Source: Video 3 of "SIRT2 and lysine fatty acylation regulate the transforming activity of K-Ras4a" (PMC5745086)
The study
The authors ask whether Ras proteins, small GTPases that work at cell membranes, carry fatty acyl groups on lysines in their C-terminal tails, whether sirtuin enzymes can remove such groups, and whether this matters for where K-Ras4a sits in human and mouse cultured cells and what it does there.

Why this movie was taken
It is one of three matching live recordings comparing normal K-Ras4a, a mutant with three C-terminal lysines changed to arginine (3KR), and the mutant shown here, C180S, in which cysteine 180, a known palmitoylation site, is changed to serine. HEK293T cells were transfected for 24 hr with K-Ras4a-C180S carrying GFP at its N-terminus. Green shows where the tagged protein is; there is no other marker. Single panel, one confocal plane, images 1 s apart for 1 min, per the caption. The file holds repeated frames. No clock, scale bar or labels are visible in the frames supplied; live imaging was done at 37°C and 5% CO2.

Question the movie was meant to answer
Where in the cell is K-Ras4a-C180S found, and does its distribution change over one minute?

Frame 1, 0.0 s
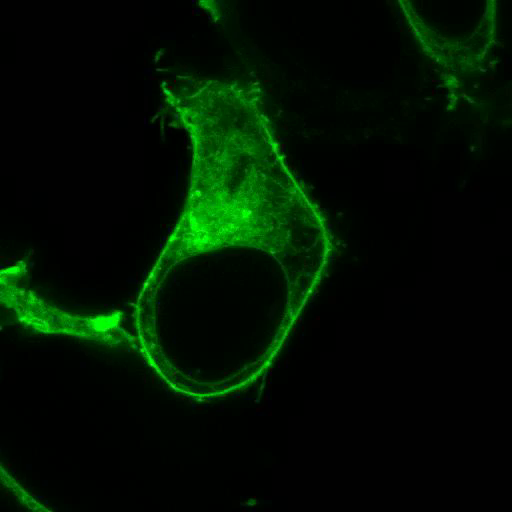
K-Ras4a is a small GTPase that signals from the inner face of membranes, held there by its C-terminal tail. From other work, a farnesyl group on the CAAX cysteine gives weak membrane affinity, and nearby lysines favour the negatively charged plasma membrane. Palmitate on cysteine 180 strengthens the hold and, in related Ras proteins, traps the protein at the Golgi for vesicular delivery to the surface. C180S cannot be palmitoylated there, so this cell tests where farnesyl, the lysines and any lysine fatty acylation can place the protein.

The mutant still reaches the plasma membrane: GFP traces a sharp continuous rim and fills fine filopodia-like protrusions. Much of it also sits inside, as a thin line around the nucleus that fits the nuclear envelope, a lacy network suggesting ER, and a dense juxtanuclear mass with a few brighter spots. That mass may include Golgi or endosomes, but without a second marker it cannot be assigned. The nuclear interior is nearly dark, which suggests that little freely diffusing protein is present, although a fusion near 48 kDa would enter pores slowly anyway. A neighbour's process, with a very bright tip, reaches this cell's edge. One frame cannot show whether these pools exchange or move.

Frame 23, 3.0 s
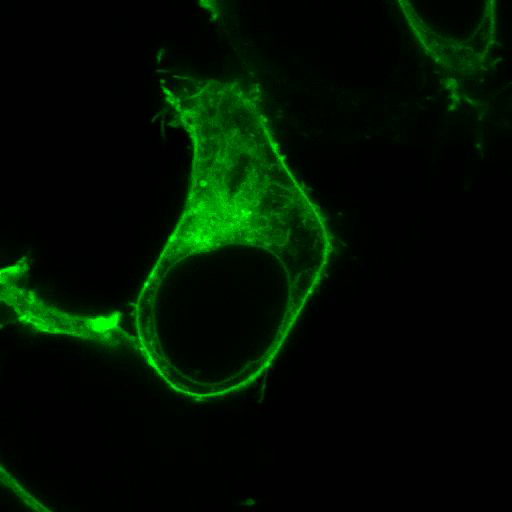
Some of the internal K-Ras4a-C180S is on mobile membranes. A bright, rounded spot beside the lateral plasma membrane holds its place at first, then appears further from the nucleus and deeper in the cytoplasm, where it stays. If this is the same spot, it moved about a tenth of a nuclear width within roughly one second. That stop-and-go step fits a vesicle or endosome pulled along microtubules by a motor, though neither track nor organelle is marked. A bright patch at the edge of the juxtanuclear mass rounds up and then fades, having either dispersed or left the confocal plane, while another spot within the mass stays put.

The lacy network near the opposite membrane also changes shape, as ER tubules do in living cells. The plasma-membrane rim and nuclear envelope look unchanged, so these local movements do not visibly shift the overall distribution. Palmitate on C180 is thus not required for K-Ras4a to be carried on at least one moving structure.

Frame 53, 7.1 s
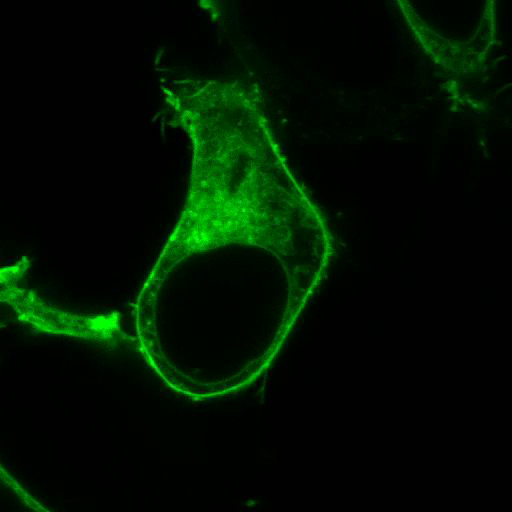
K-Ras4a-C180S keeps its overall distribution while the membranes carrying it continue to rearrange. The rounded spot that had moved inward now stays in place and dims over several seconds, and the brighter spot within the juxtanuclear mass holds until about 5.7 s, then blends into its surroundings. Because the plasma-membrane rim stays bright, general bleaching is unlikely. More likely these small organelles drifted out of the thin confocal plane, although fusion with other membranes or loss of the protein from them is possible.

Small puncta become clearer in the narrow cytoplasm between nucleus and plasma membrane, on the side facing the neighbour's process. They may be vesicles entering the plane, but their direction cannot be followed. Across the nucleus, the fine strands change their branching, consistent with ER tubules extending and joining.

No net shift between the internal membranes and the surface is visible. Steady signal could still hide balanced exchange, which would need photobleaching or photoactivation to detect.

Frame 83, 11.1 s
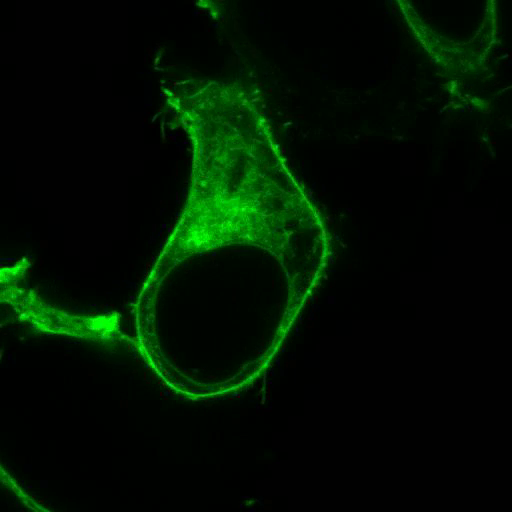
K-Ras4a-C180S remains on the same membranes while the finer internal ones keep remodelling. In the cytoplasm between the nucleus and the far lateral plasma membrane, a hooked strand opens and is lost by about 9 s. By 11.1 s a different branched strand spans part of this region, between larger dark gaps. This turnover within seconds fits ER tubules sliding, retracting and rejoining, probably along microtubules. The dark gaps also suggest that little of the protein is free in the cytosol, although they could include unlabelled organelles.

The juxtanuclear mass stays put, but its signal gathers into a broader bright patch against the nucleus from about 9 s. Clustering of Golgi or endosomal membranes, or their movement into the confocal plane, could explain this. Across the mass, two or three puncta line up into a short row from about 8 to 11 s, perhaps vesicles lining up or a tubule coming into focus. The rounded organelle that had stepped inward is still there, dimmer but jittering around the same place, so its fading was not loss. The puncta facing the neighbour fade, with no visible delivery to the surface. The thin link to the neighbour's process stays continuous, and the plasma-membrane rim shows no net gain or loss.

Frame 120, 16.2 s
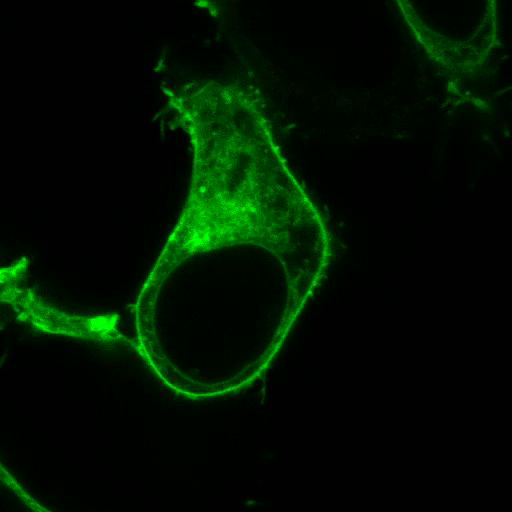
K-Ras4a-C180S is still being carried on a moving organelle. The rounded spot that stepped inward early on holds its place until about 14 s, regaining its brightness, then by 15.2 s has stepped back toward the nucleus by about a tenth of a nuclear width. That brings it close to where it began, after which it only jitters. One organelle making two fast steps in roughly opposite directions, with a twelve-second pause between, fits an endosome or vesicle that engages microtubule motors intermittently. If the nucleus is about 12 µm wide, each step is about 1 µm in a second, a plausible motor speed, though tethering to a shifting ER or Golgi membrane remains possible.

The bright patch against the nucleus briefly resolves into a ring with a dim centre around 12 to 14 s, then becomes irregular again. A ring would place the protein on the limiting membrane of a swollen endosome or a curved Golgi element, or on vesicles grouped around an unlabelled core, but none is marked. The row of puncta across the mass joins into a short, slightly curved element from about 12 s.

In the lateral cytoplasm, the branched strand withdraws or leaves the plane, widening the dark gap, as continued ER remodelling would do. The plasma-membrane rim and nuclear envelope stay steady, so there is still no visible net redistribution.

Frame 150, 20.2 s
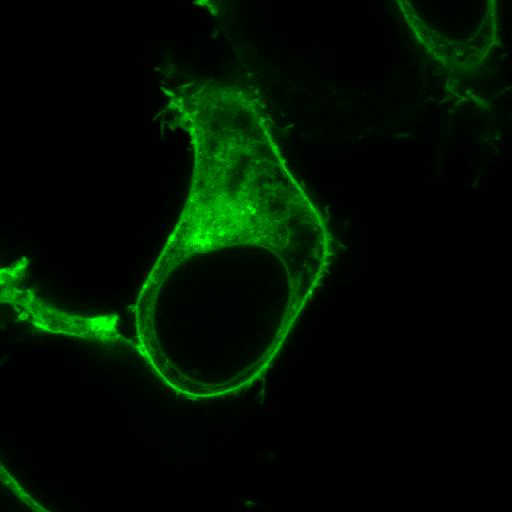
K-Ras4a-C180S's moving organelle drops out of view. The rounded spot that had stepped back toward the nucleus stays paused and distinct until about 19 s. At 19.3 s a fainter spot lies about a tenth of a nuclear width nearer the nucleus, at the edge of the juxtanuclear mass, and by 20.2 s it is gone. If these are the same organelle, this is its third step and the second toward the nucleus, as dynein-driven transport would give; it then merged with the mass's signal or left the confocal plane. Fusion there is possible but not shown.

Across the mass, the short curved element persists and bends more sharply by 19 to 20 s, perhaps a tubular endosome or Golgi tubule, carrying the mutant without C180 palmitate. The bright patch against the nucleus stays anchored. In the lateral cytoplasm, fine strands and a loop-like outline re-form in the region that had emptied, as expected for ER tubules rejoining or re-entering the plane.

At the cell's narrow end, a bright cluster disperses by about 18 s, possibly a folding membrane. The plasma-membrane rim holds steady, so these local changes still produce no visible net shift.

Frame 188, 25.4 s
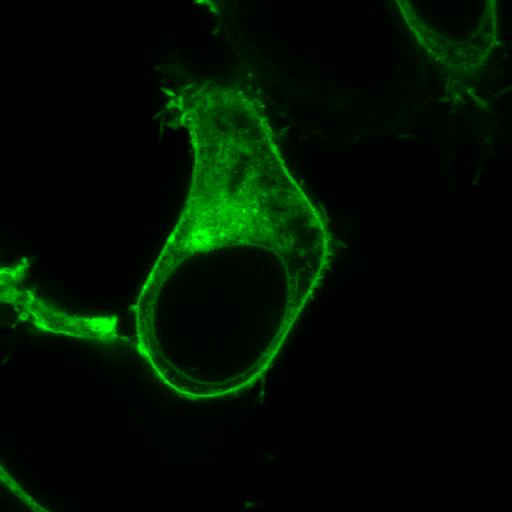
K-Ras4a-C180S stays concentrated on an anchored perinuclear membrane that keeps changing shape. The bright patch against the nucleus again shows a dim centre, deepest at about 21 s, which shallows from about 24 s as the patch becomes more compact. The ring's return at the same site strengthens the idea of one persistent curved membrane, such as a large endosome or Golgi element, tilting or shifting through the confocal plane, although a cluster of small vesicles regrouping would look similar.

Across the mass, the short curved element holds until about 24 s, then breaks into two weaker spots by 25.4 s. Fission of a tubule would produce this, but so would tilting out of the plane. A bright punctum flashes up at 23.3 s where the nuclear envelope meets the lateral cytoplasm and dims within a second or two, as a vesicle crossing the plane would.

Beside the lateral nuclear envelope, fine cross-linked strands become clear from about 22 s, probably ER tubules rejoining or entering the plane. The thin link to the neighbour's process fades to about half its early brightness. The plasma-membrane rim and nuclear envelope are unchanged, so local remodelling still brings no visible net redistribution.

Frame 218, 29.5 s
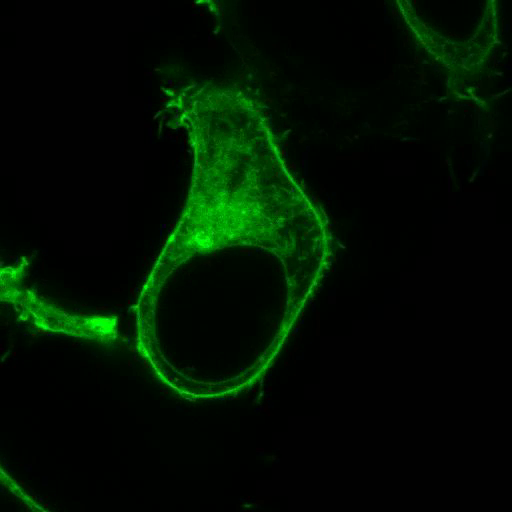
K-Ras4a-C180S marks a membrane network that spreads back into the lateral cytoplasm. The dark gaps there persist through about 26.7 s, then fine curved strands appear, and by 28.8 to 29.5 s a denser branched mesh occupies much of the space between the juxtanuclear mass and the plasma membrane. ER tubules extending and rejoining would do this, though a sheet of network drifting into the confocal plane would look similar. Meanwhile the cross-linked strands beside the lateral nuclear envelope lose their ladder-like form, so nearby parts of the network are not changing in step.

The anchored patch against the nucleus loosens from about 26.7 s, then is smaller by 29.5 s, with a hint of a dim centre. That fits the same curved membrane shifting through the plane, but a regrouping vesicle cluster remains possible. The thin link to the neighbour's process, fading for several seconds, is almost gone by 28.4 s, having retracted, broken or left the plane. On the plasma membrane near the narrow end, a local thickening appears by 28.4 s; a fold or protrusion base could produce it, as could an arriving vesicle. The rim stays continuous, so the internal pool is rearranging without a visible net transfer to the surface.

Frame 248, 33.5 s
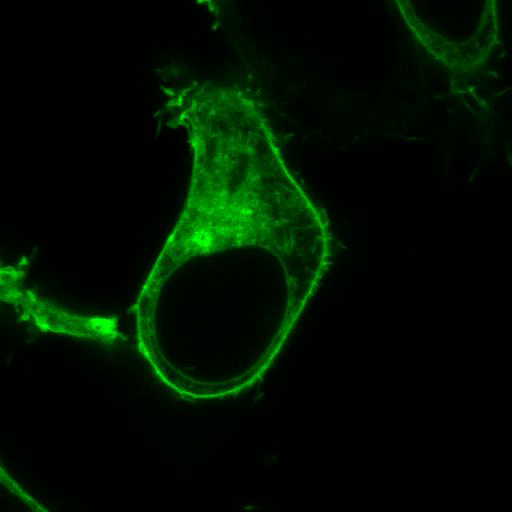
K-Ras4a-C180S again outlines a ring at the anchored membrane against the nucleus, though only faintly. The patch is compact at 31.5 s, then opens around a small, shallow dim centre by 32.4 to 33.5 s. This third appearance at the same site favours one long-lived structure, such as a large endosome, a curved Golgi element or vesicles held around a fixed core, rather than vesicles regrouping by chance. Without a marker, its identity stays open.

Within the juxtanuclear mass, small puncta sharpen from about 30.8 s. A short bright element stands out at 33.5 s where the earlier curved element had broken into two spots, so a tubule may have re-formed, tilted back into the plane, or been replaced by a new vesicle. The lateral mesh thins into separate strands with wider gaps, probably ER tubules retracting or leaving the plane.

On the plasma membrane near the narrow end, the local thickening persists, and no vesicle is seen approaching or leaving it. Elsewhere the rim holds steady, so no net redistribution is visible.

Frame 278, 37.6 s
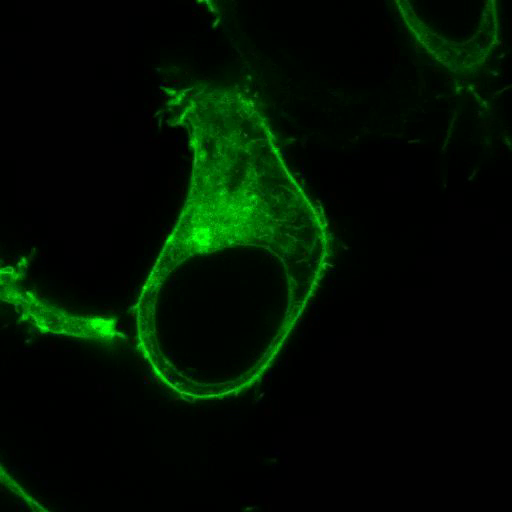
K-Ras4a-C180S stays concentrated on the anchored membrane against the nucleus, which closes up again. Its ring form lasts to about 34.2 s, then the dim centre largely fills and the membrane becomes a compact, sharply bounded body by 36.9 to 37.6 s. It does not scatter, which again favours one long-lived organelle changing shape or tilting through the plane. The short bright element in the juxtanuclear mass fades after 34.2 s, having moved out of the plane or merged with its surroundings.

In the lateral cytoplasm, curved strands appear by 35.6 s and become a finer branched array reaching from the mass toward the plasma membrane by 37.6 s, probably ER tubules extending again or entering the plane.

At 37.6 s a small spot appears just inside the plasma membrane, near the thickening at the narrow end. It could be a vesicle arriving, leaving or passing through the plane; one frame cannot give its direction. The rim otherwise holds steady, so there is still no visible net redistribution.

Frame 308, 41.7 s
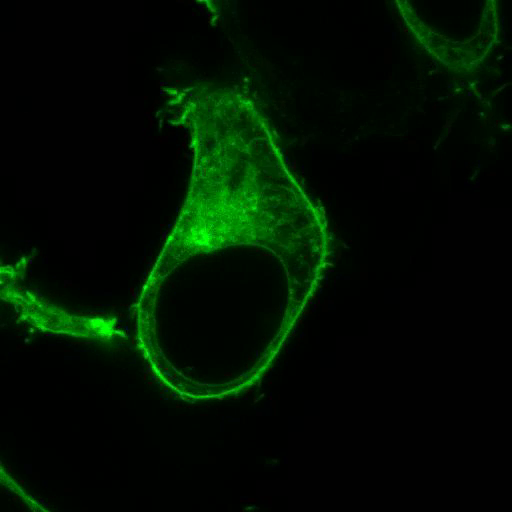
K-Ras4a-C180S again outlines a ring at the anchored membrane beside the nucleus. The compact body opens around a dim centre by 39.0 s, stays open to about 40.3 s, then fills and becomes a looser, irregular patch by 41.7 s. This fourth appearance at one site further supports a single persistent structure, with its membranes passing through the plane at changing angles.

The small spot inside the plasma membrane near the narrow end is gone by 39.0 s, while the adjacent rim does not visibly brighten. Fusion with the surface is therefore not supported, though a single vesicle might add too little protein to see; leaving the plane is at least as likely.

In the lateral cytoplasm, the branched array breaks into short pieces and puncta by 39.0 s. Longer curved strands then appear nearer the narrow end from 39.6 s and persist, probably ER tubules re-forming or entering the plane. The plasma-membrane rim and nuclear envelope remain steady, so no net redistribution is visible.

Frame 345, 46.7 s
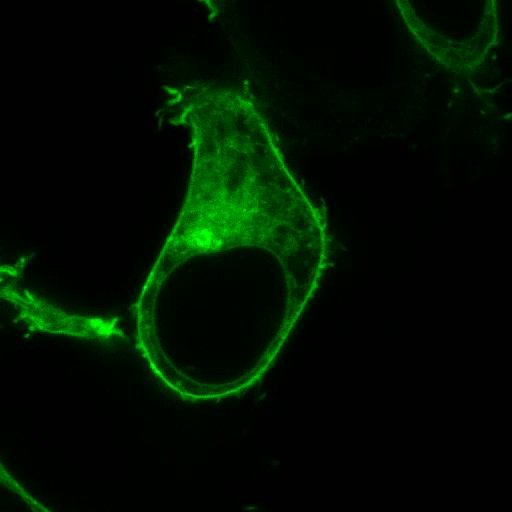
K-Ras4a-C180S keeps tracing the anchored membrane beside the nucleus, which tightens from a loose patch at 42.5 s into a brighter, compact body by 44.3 s. It opens into a sharp ring at 45.1 to 45.9 s, then its centre mostly fills by 46.7 s, with a smaller lobe beside it along the nuclear envelope. The lobe could be a docked vesicle, a bud or another part of a folded Golgi element; no fusion or fission is resolved. The brightening could be more membrane entering the plane, so it does not show recruitment of the protein.

In the lateral cytoplasm, the long curved strands are lost by about 43.3 s. From 44.3 s, short strands joined around rounded dark gaps replace them near the nucleus. This polygonal pattern strengthens the ER reading, with tubules probably rejoining at junctions, although a different layer could have entered the plane. The plasma-membrane rim holds steady, so there is still no visible net shift.

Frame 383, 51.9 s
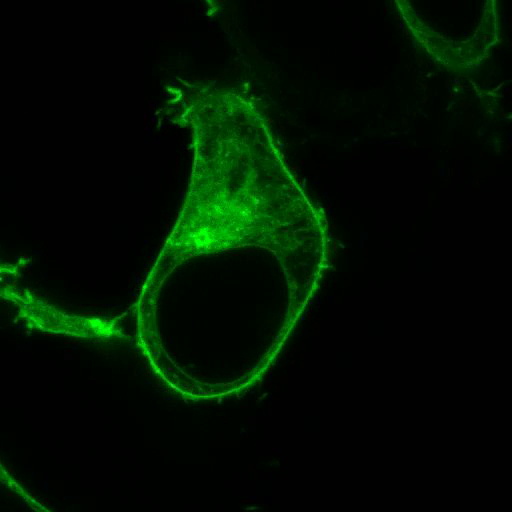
K-Ras4a-C180S lines a new thin process that the neighbour sends out to this cell. The neighbour's tip sprouts a short spike at about 48 s, which lengthens over the next three seconds and by 51.9 s meets a small protrusion already standing on this cell. The contact lies nearer the narrow end than the earlier link did, so a new bridge has formed rather than the old one returning. Stepwise lengthening from the tip fits an actin-driven filopodium, although part of it may have swung into the plane.

K-Ras4a-C180S again outlines a ring at the anchored membrane beside the nucleus, and this time the ring holds longer. The body tightens by 48.5 s while its lobe along the nuclear envelope fades, then opens around a small dim centre from 49.3 s, clear from 50.8 s and still present at 51.9 s. The lobe may have been absorbed or left the plane. The ring is now smaller and rounder, which could be a large endosome's limiting membrane, a curved Golgi element, or vesicles packed around a fixed core; a marker would be needed to decide.

In the lateral cytoplasm, the rounded gaps fill by about 48.5 s, and straighter strands then run from the juxtanuclear mass toward the plasma membrane. ER tubules pulled along microtubules would look like this, as would another layer entering the plane. The plasma-membrane rim shows no visible net redistribution.

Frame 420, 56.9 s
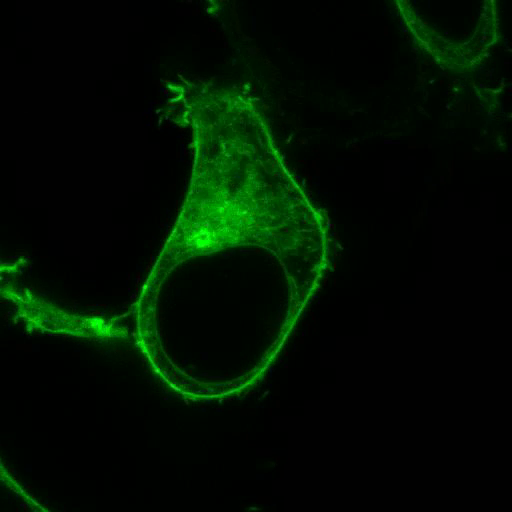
K-Ras4a-C180S holds its ring on the anchored membrane beside the nucleus through this interval. The dim centre is clearest around 54.3 to 55.2 s and still present at 56.9 s, when the side nearest the nucleus is brighter. Crest to crest the ring spans about a twelfth of the nuclear width. Its steadiness favours a stable structure over a passing cluster, probably a large endosome or curved Golgi element. In other cells recycling endosomes gather around the centrosome (PMC11853475), so labelled vesicles around that unlabelled core are an alternative.

In the lateral cytoplasm, the straight strands blur by about 54.3 s and are replaced by shorter ones, while a thin strand brightens along the lateral nuclear envelope from 55.2 s. Under this turnover the network has slowly filled the space: the dark gaps that took up about two thirds of the strip beside the plasma membrane at the start now take up about a fifth. Net ER spreading or a slow shift of the plane could do this.

The neighbour's process broadens at its tip and keeps its thin bridge, consistent with a small actin-driven protrusion. After nearly a minute the plasma-membrane rim and the interior have dimmed together by roughly a tenth to a sixth, as bleaching would do, so the mutant shows no visible net shift between them, though balanced exchange remains untested.

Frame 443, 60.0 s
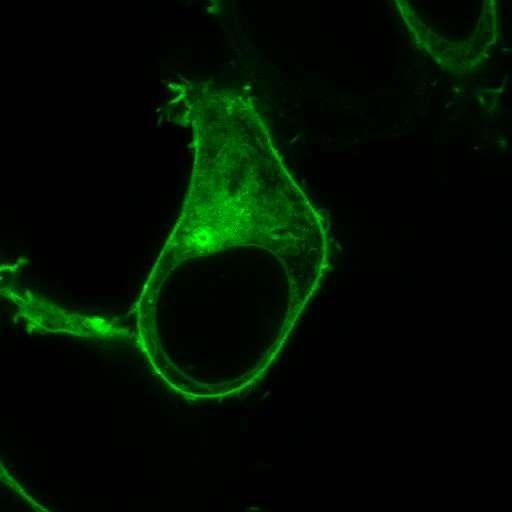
K-Ras4a-C180S ends the minute on the membranes where it began, with local remodelling still under way. The ring beside the nucleus stays open throughout and is round and evenly rimmed at 60.0 s. Its persistence fits a stable, hollow structure, perhaps a large endosome, though a Golgi element or vesicles packed around the centrosome are not excluded.

In the lateral cytoplasm, long thin strands give way to shorter, thicker ones by 60.0 s, including a bright bar pointing toward the plasma membrane that stands out from about 58.9 s. Curved strands toward the narrow end are lost by 58.0 s, while another runs alongside the plasma membrane until about 59.5 s, as ER tubules sliding or leaving the plane would do. The bridge to the neighbour's process weakens by 58.9 s and is no longer continuous at 60.0 s, so this second contact lasted only about seven seconds.

In this cell, therefore, C180 palmitate is not essential for surface localization, but a large internal pool remains. The matching recordings lack such a pool: normal K-Ras4a lines the surface with only sparse internal puncta, and 3KR adds many discrete puncta but no visible nuclear envelope line or ER-like network. That contrast suggests that losing C180 palmitate leaves the protein on internal membranes, as reported for oncogenic KRAS4A-C180S in NIH3T3 cells (PMC4696201).

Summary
K-Ras4a signals from membranes, and its C-terminal tail decides which ones hold it. From other work, farnesyl gives a weak hold, lysines favour the negatively charged plasma membrane, and palmitate on C180 strengthens attachment. Without C180, K-Ras4a-C180S still lines the plasma membrane and its protrusions throughout the minute. A large pool also sits on a probable nuclear envelope, an ER-like network and a dense juxtanuclear mass, while the nuclear interior stays nearly dark.

These membranes keep moving. One rounded organelle, probably an endosome or vesicle, steps inward at about 2 s, pauses for twelve seconds, steps back at about 15 s, probably steps toward the juxtanuclear mass at 19 s and is lost by 20.2 s. Lateral strands disappear, return and reconnect within seconds, as ER tubules do, and the dark gaps among them slowly fill, although drift through the confocal plane may contribute. An irregular patch against the nucleus forms a ring around 13, 21 and 39 s, more faintly at 33 and 45 s, and stays open from about 50 s to the end. Rim and interior dim together by roughly a tenth to a sixth, so their proportions do not visibly shift.

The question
K-Ras4a-C180S is found at the plasma membrane and on abundant internal membranes, and this overall distribution does not visibly change over one minute, although individual internal membranes do. The frames at 0.0, 16.2, 29.5, 46.7 and 60.0 s all show the continuous rim, nuclear outline and juxtanuclear pool, and average interior signal stays at about a third of the rim's. In the matching recordings it is about 1% of the rim for normal K-Ras4a and 5% for 3KR, whose internal signal is discrete puncta, so the network-like pool appears only with C180S. A mainly internal location of oncogenic KRAS4A-C180S was also reported in NIH3T3 cells (PMC4696201). The movie answers the question partly: broad location and its stability are clear, but this is one overexpressing cell per construct, expression and gain may differ, the organelles have no markers, and one plane cannot exclude balanced exchange or movement out of focus.

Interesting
1. The ring beside the nucleus (clear at 21, 39, 55 and 60.0 s) suggests K-Ras4a-C180S on the limiting membrane of a hollow organelle, perhaps a large endosome or macropinosome, or on vesicles packed around the centrosome. I am confident of the ring, but not of its identity. Rab5, Rab7, Rab11, LAMP1, Golgi and centrosome markers, fluid-phase dextran uptake and z-stacks would test it.

2. The nuclear-envelope line and lateral network suggest that farnesylated protein without C180 palmitate dwells on the ER, either sampling it in transit or awaiting CAAX processing. ER location is likely, and neither matching recording shows such a pattern; the reason is a guess. An ER marker, photoactivation there, ICMT inhibition and lower expression would help.

3. The neighbour's process makes two separate thin contacts with this cell. The first is present from the start (seen at 16.2 s) and fades away by about 30 s; the second grows out from the tip at 48 to 52 s, reaches a different site and is broken by 60.0 s. It could be exploratory, actin-driven contact, possibly influenced by overexpressed Ras. The outgrowth is clear, but true detachment is uncertain. Volumetric imaging with an actin marker, compared with cells expressing a membrane-targeted GFP, would test this.

